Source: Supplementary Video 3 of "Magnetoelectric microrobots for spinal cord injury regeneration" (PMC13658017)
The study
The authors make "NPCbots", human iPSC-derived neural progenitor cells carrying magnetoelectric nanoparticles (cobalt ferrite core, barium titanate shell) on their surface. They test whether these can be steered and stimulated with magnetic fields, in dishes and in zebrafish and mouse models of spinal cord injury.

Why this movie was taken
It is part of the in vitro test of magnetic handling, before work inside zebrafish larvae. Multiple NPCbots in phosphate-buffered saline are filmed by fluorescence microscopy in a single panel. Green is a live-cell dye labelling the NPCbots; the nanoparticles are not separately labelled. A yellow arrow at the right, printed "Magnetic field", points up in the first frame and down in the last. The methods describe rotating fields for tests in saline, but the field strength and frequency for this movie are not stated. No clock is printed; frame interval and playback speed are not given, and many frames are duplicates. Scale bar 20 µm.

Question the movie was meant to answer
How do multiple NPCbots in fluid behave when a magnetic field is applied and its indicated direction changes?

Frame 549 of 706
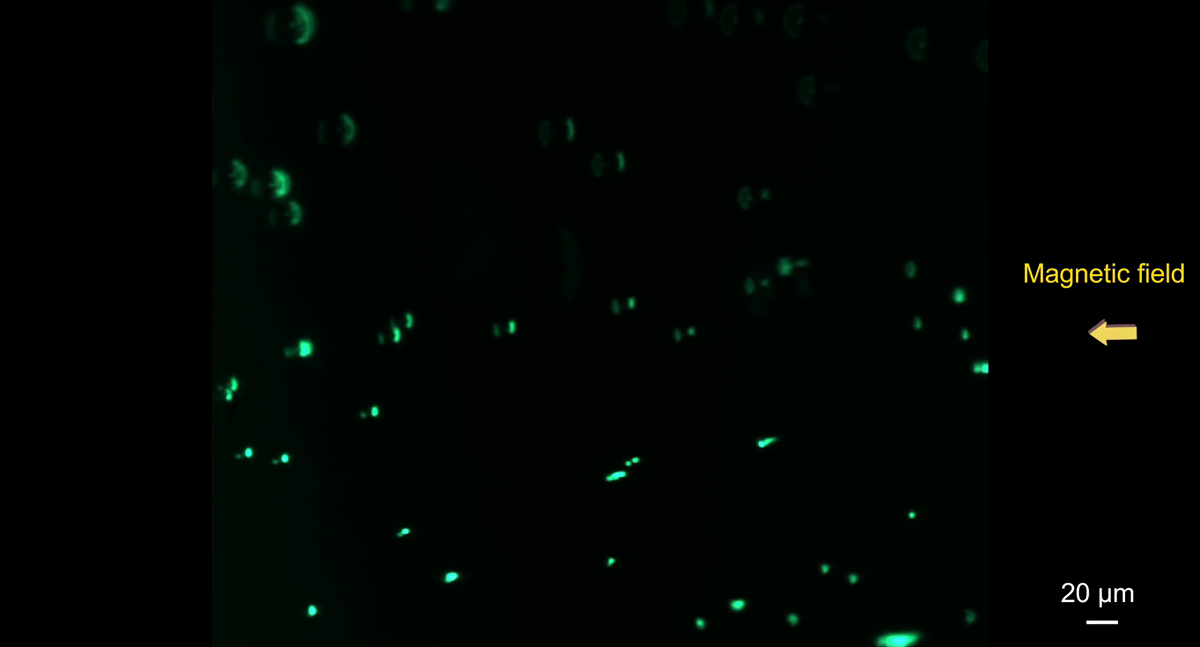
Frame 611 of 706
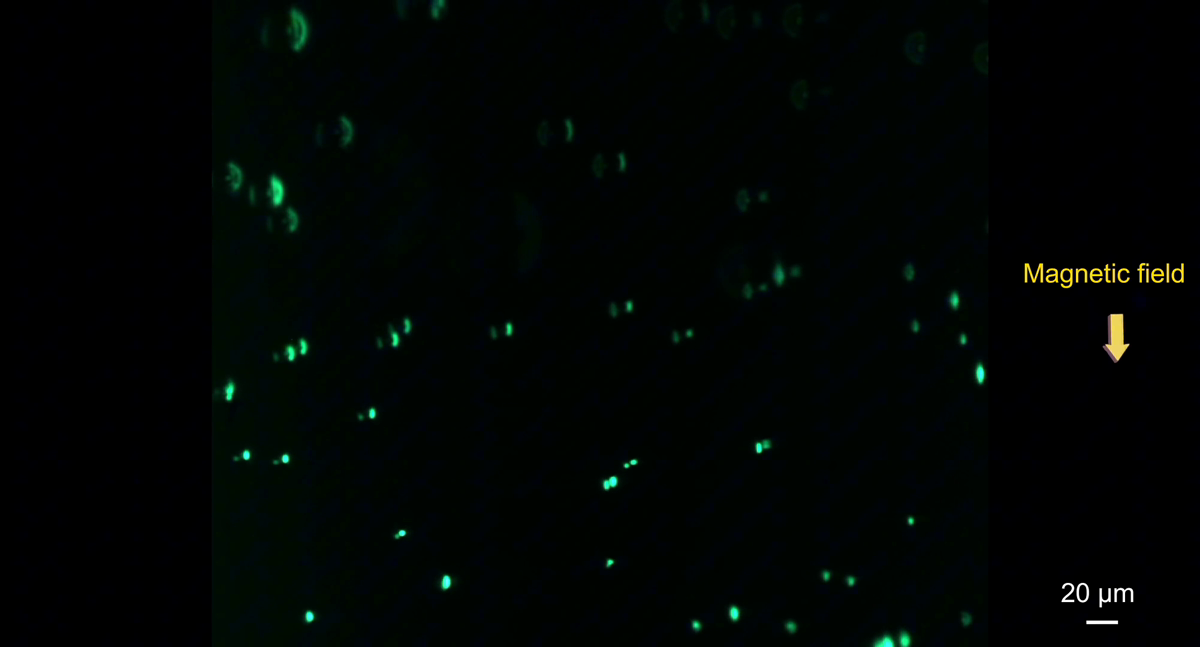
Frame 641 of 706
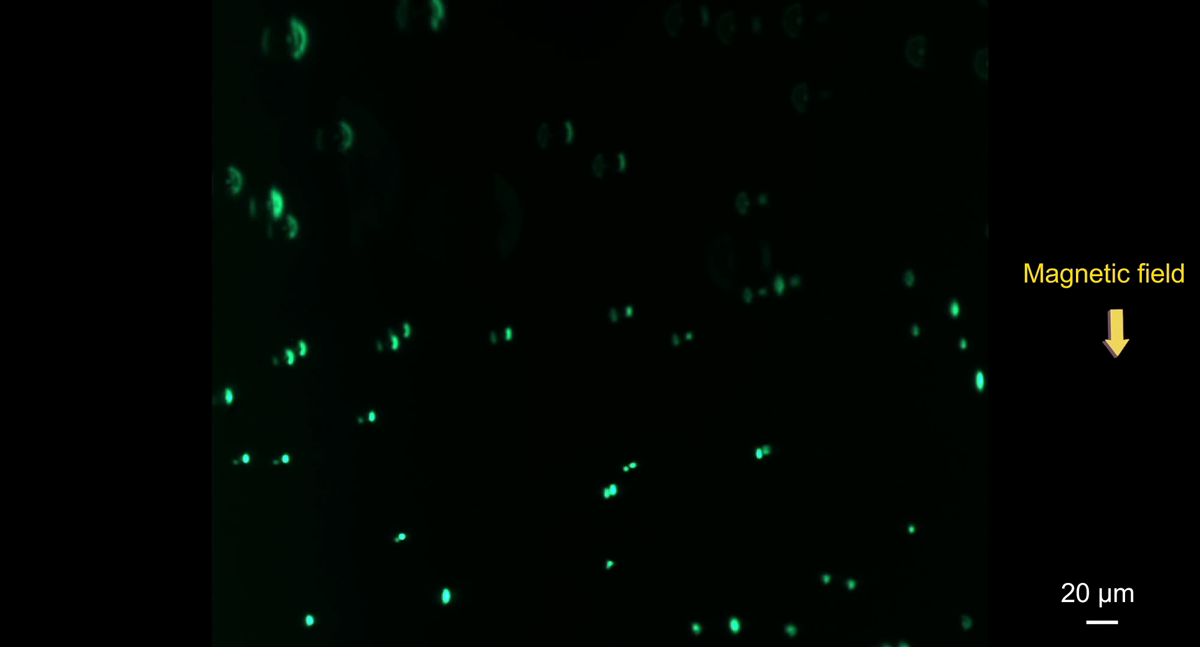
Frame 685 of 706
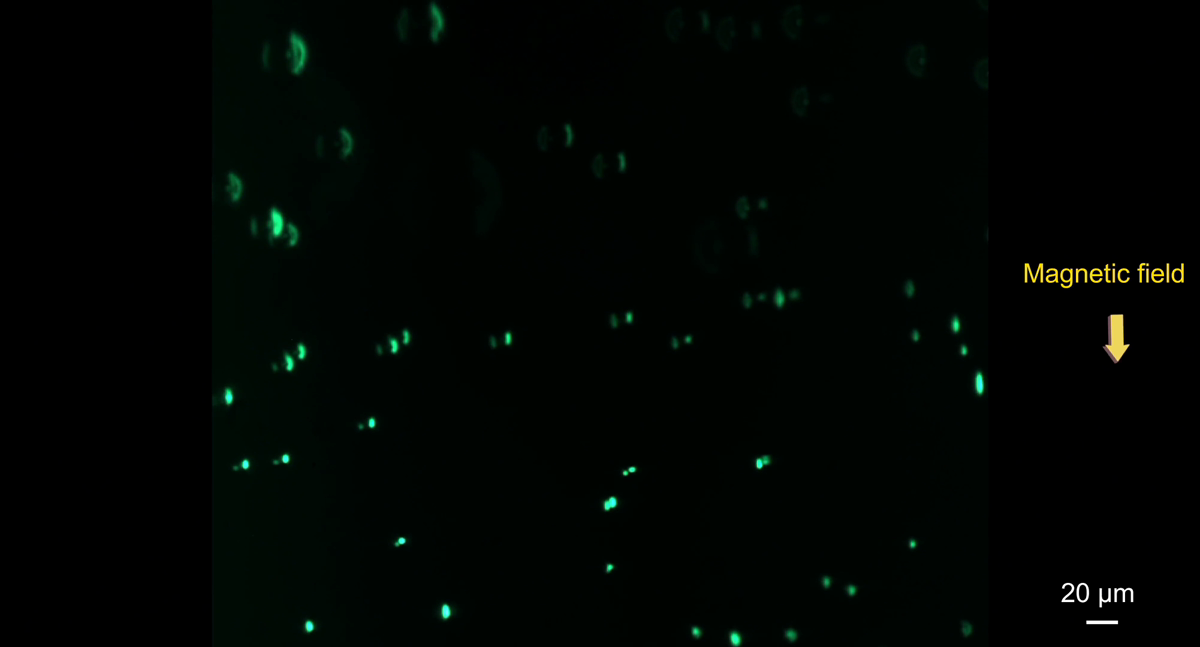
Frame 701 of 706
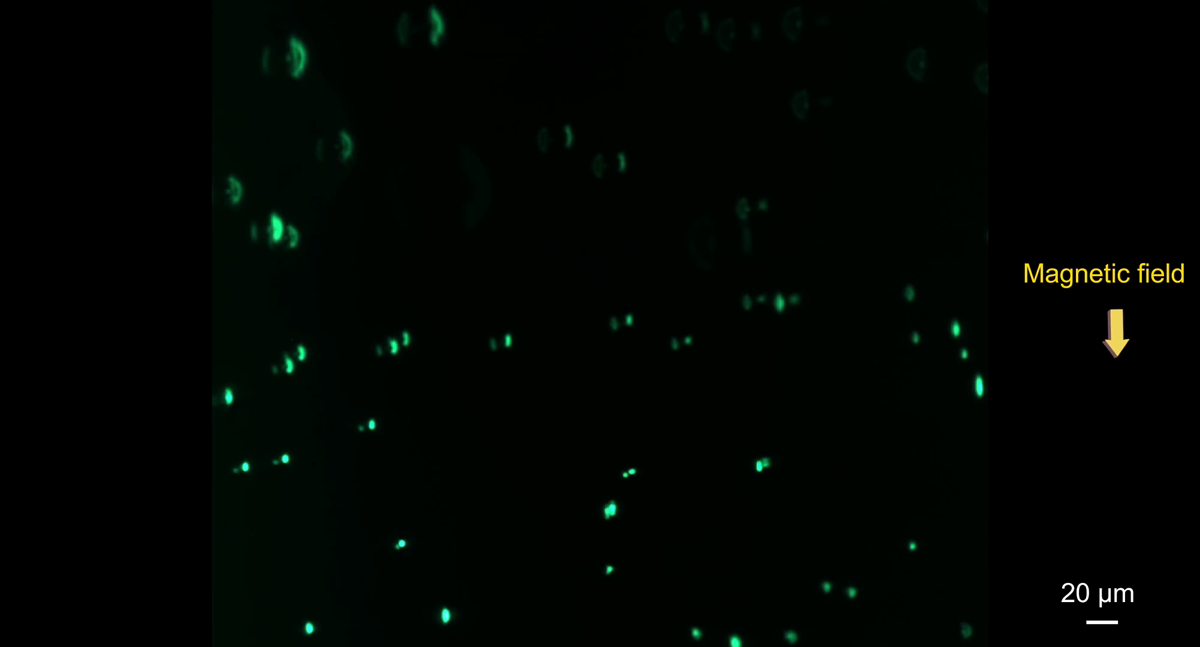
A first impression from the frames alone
A fast aggregate becomes two slow cells after it splits. Seen: while intact it was among the fastest bodies. It broadens by 570 and is two bodies by 589, and both then lag. The halves also keep drawing apart: their sideways spacing hardly changes while the lower-left one slides ahead, so the spacing grows from about 7 to about 10 µm by 701. Inference: the pair geometry may have aided propulsion, as a longer rolling body would; or the halves have gripped the dish, or the load is divided. There is only one clear event, and the heading changed at the same moment, so cause is not shown.

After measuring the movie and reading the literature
A fast rolling cell pair splits and slows
In one of eleven fast-moving bodies tracked through the last turn, a pair of magnetically driven cells came apart and both parts then moved at or below the usual slow speed, but other bodies changed speed without splitting and another stayed fast after losing a piece, so the split is not shown to be the cause.

The cause of the slowing is untested: there is one split, it coincides with a turn, and the general test of shape against speed was not significant (43 comparisons, rho 0.26, p 0.10). The event itself is real.

Neural progenitor cells coated with magnetic particles roll across a dish under one shared field, yet not alike. With duplicate frames removed, speeds have a main peak near 2.0-2.5 px per distinct image and a broader one near 4.5-6. The body in question was in the fast group for three headings: 5.9, 4.9 and 5.8.

As the heading turned from left to down, it came apart. Two lobes are plain at frame 565 and two bodies at 579. Brightness was conserved and shared 0.55 to 0.45, so the parts are roughly equal; that each is a single cell is inferred. The lower-left part then moved at 1.97, an ordinary slow speed, and the upper-right at 0.91. Their sideways gap opened slightly and held, while one slid ahead, taking the spacing from 7.1 to 11.3 µm.

Of eleven fast bodies at this turn, only this one split into resolved halves, and it slowed most, to about a quarter. Seven of the other ten kept at least 90% of their speed. Three slowed to 46, 64 and 72% without a resolved split, though two of these are too blurred to exclude one. One small round body nearly doubled its speed with no visible change of shape. Another shed a small pair earlier and stayed fast, and kept 90% of its speed at this turn with its lobes side by side.

The likeliest account, at about even odds, is geometric: a pair tumbling end over end has a longer rolling radius, and is left with single-cell radii when it lies along the rolling axis, where magnetic forces would also push it apart. Three in-focus bodies do lengthen along their direction of travel, but neither the rolling nor the push was measured. Grip or load may explain why one half is slower still.

The source paper, in the passages read, calls this controlled movement and reports no splitting; its Extended Data Fig. 1 could be read only as a legend. Nearest known work is the colloidal microwheels, where larger wheels roll faster; double alginate spheres also outrun single ones. What is left as new is one live-cell example. The two other movies opened show no pair to test.

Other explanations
1. An independent speed change at the turn, coincident with the split: 30%. For: 3 of 10 other fast bodies slowed at this turn without a resolved split; body 41 fell 5.0 to 2.3 at the first turn, 37 fell 5.0 to 2.5 at the second, 36 sped up at the third. Bodies 6 and 7 are badly out of focus and could hide a split. Against: 7 of 10 kept at least 0.90; the mover kept 0.83 and 1.18 through its two earlier turns; its drop is the largest of the 11.

2. Grip on the dish or uneven particle load as main cause: 15%. For: the upper-right part is slower than ordinary (0.91 v. 2.1); stuck bodies exist, such as (285,457). Against: the lower-left part runs at ordinary slow speed. Neither load nor adhesion was measured.

3. Never bound, two overlapping cells drifting apart: about 4%. Against: fast and together through three headings.

4. Ghost image, defocus or editing artefact: about 1%. Every bright cell has a faint ghost to its lower left, but the parts share brightness 0.55/0.45 and diverge. Duplicate frames were removed.

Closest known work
Nearest: PMC4725760 (opened), colloidal microwheels. Same: wheels of more beads roll faster at equal field, and tilt matters. Differs: superparamagnetic beads assembled on purpose; they come apart when the field is off, and the passages read report no split at a heading change. Left as new: one split of a live-cell body at a turn, with slow parts.

PMC9321327 (opened): double alginate spheres at 279.7 and 180.5 µm/s v. single ones at 121.9 and 143.4 in one swarm. Differs: about 100 µm, gelled together, no splitting in the passages read.

PMC8020797 (opened): 2 x 4 µm doublets and 8.5 µm singles of similar height roll at similar speed on flat glass. Fits effective height, not particle number, as the driver.

PMC6425453 (opened): self-assembled chains; speed depends on chain length, and field geometry sets attraction or repulsion. Differs: precessing field, beads.

PMC5121419 (abstract only): theory of fission and fusion of magnetic swimmer clusters.

PMC7615227 (keyword search): stem cells guided by rotating field; only a reference list was returned, so its text was not checked.

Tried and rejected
Length along heading as a predictor of speed: 43 comparisons, rho 0.26, p 0.10, not significant. Brightness as a predictor: rho 0.47, 0.55 and 0.38 in the first three headings, but 0.21 (p 0.26) in the last. Turn alone as cause: 7 of 10 other fast bodies unaffected, 3 slowed, so not excluded. Splitting always slows: body 35 shed a small pair and stayed fast. Ghost or defocus: rejected by conserved brightness and diverging centroids. A first attempt followed the wrong bright body, at (255,273); the mover was then identified as track 27.

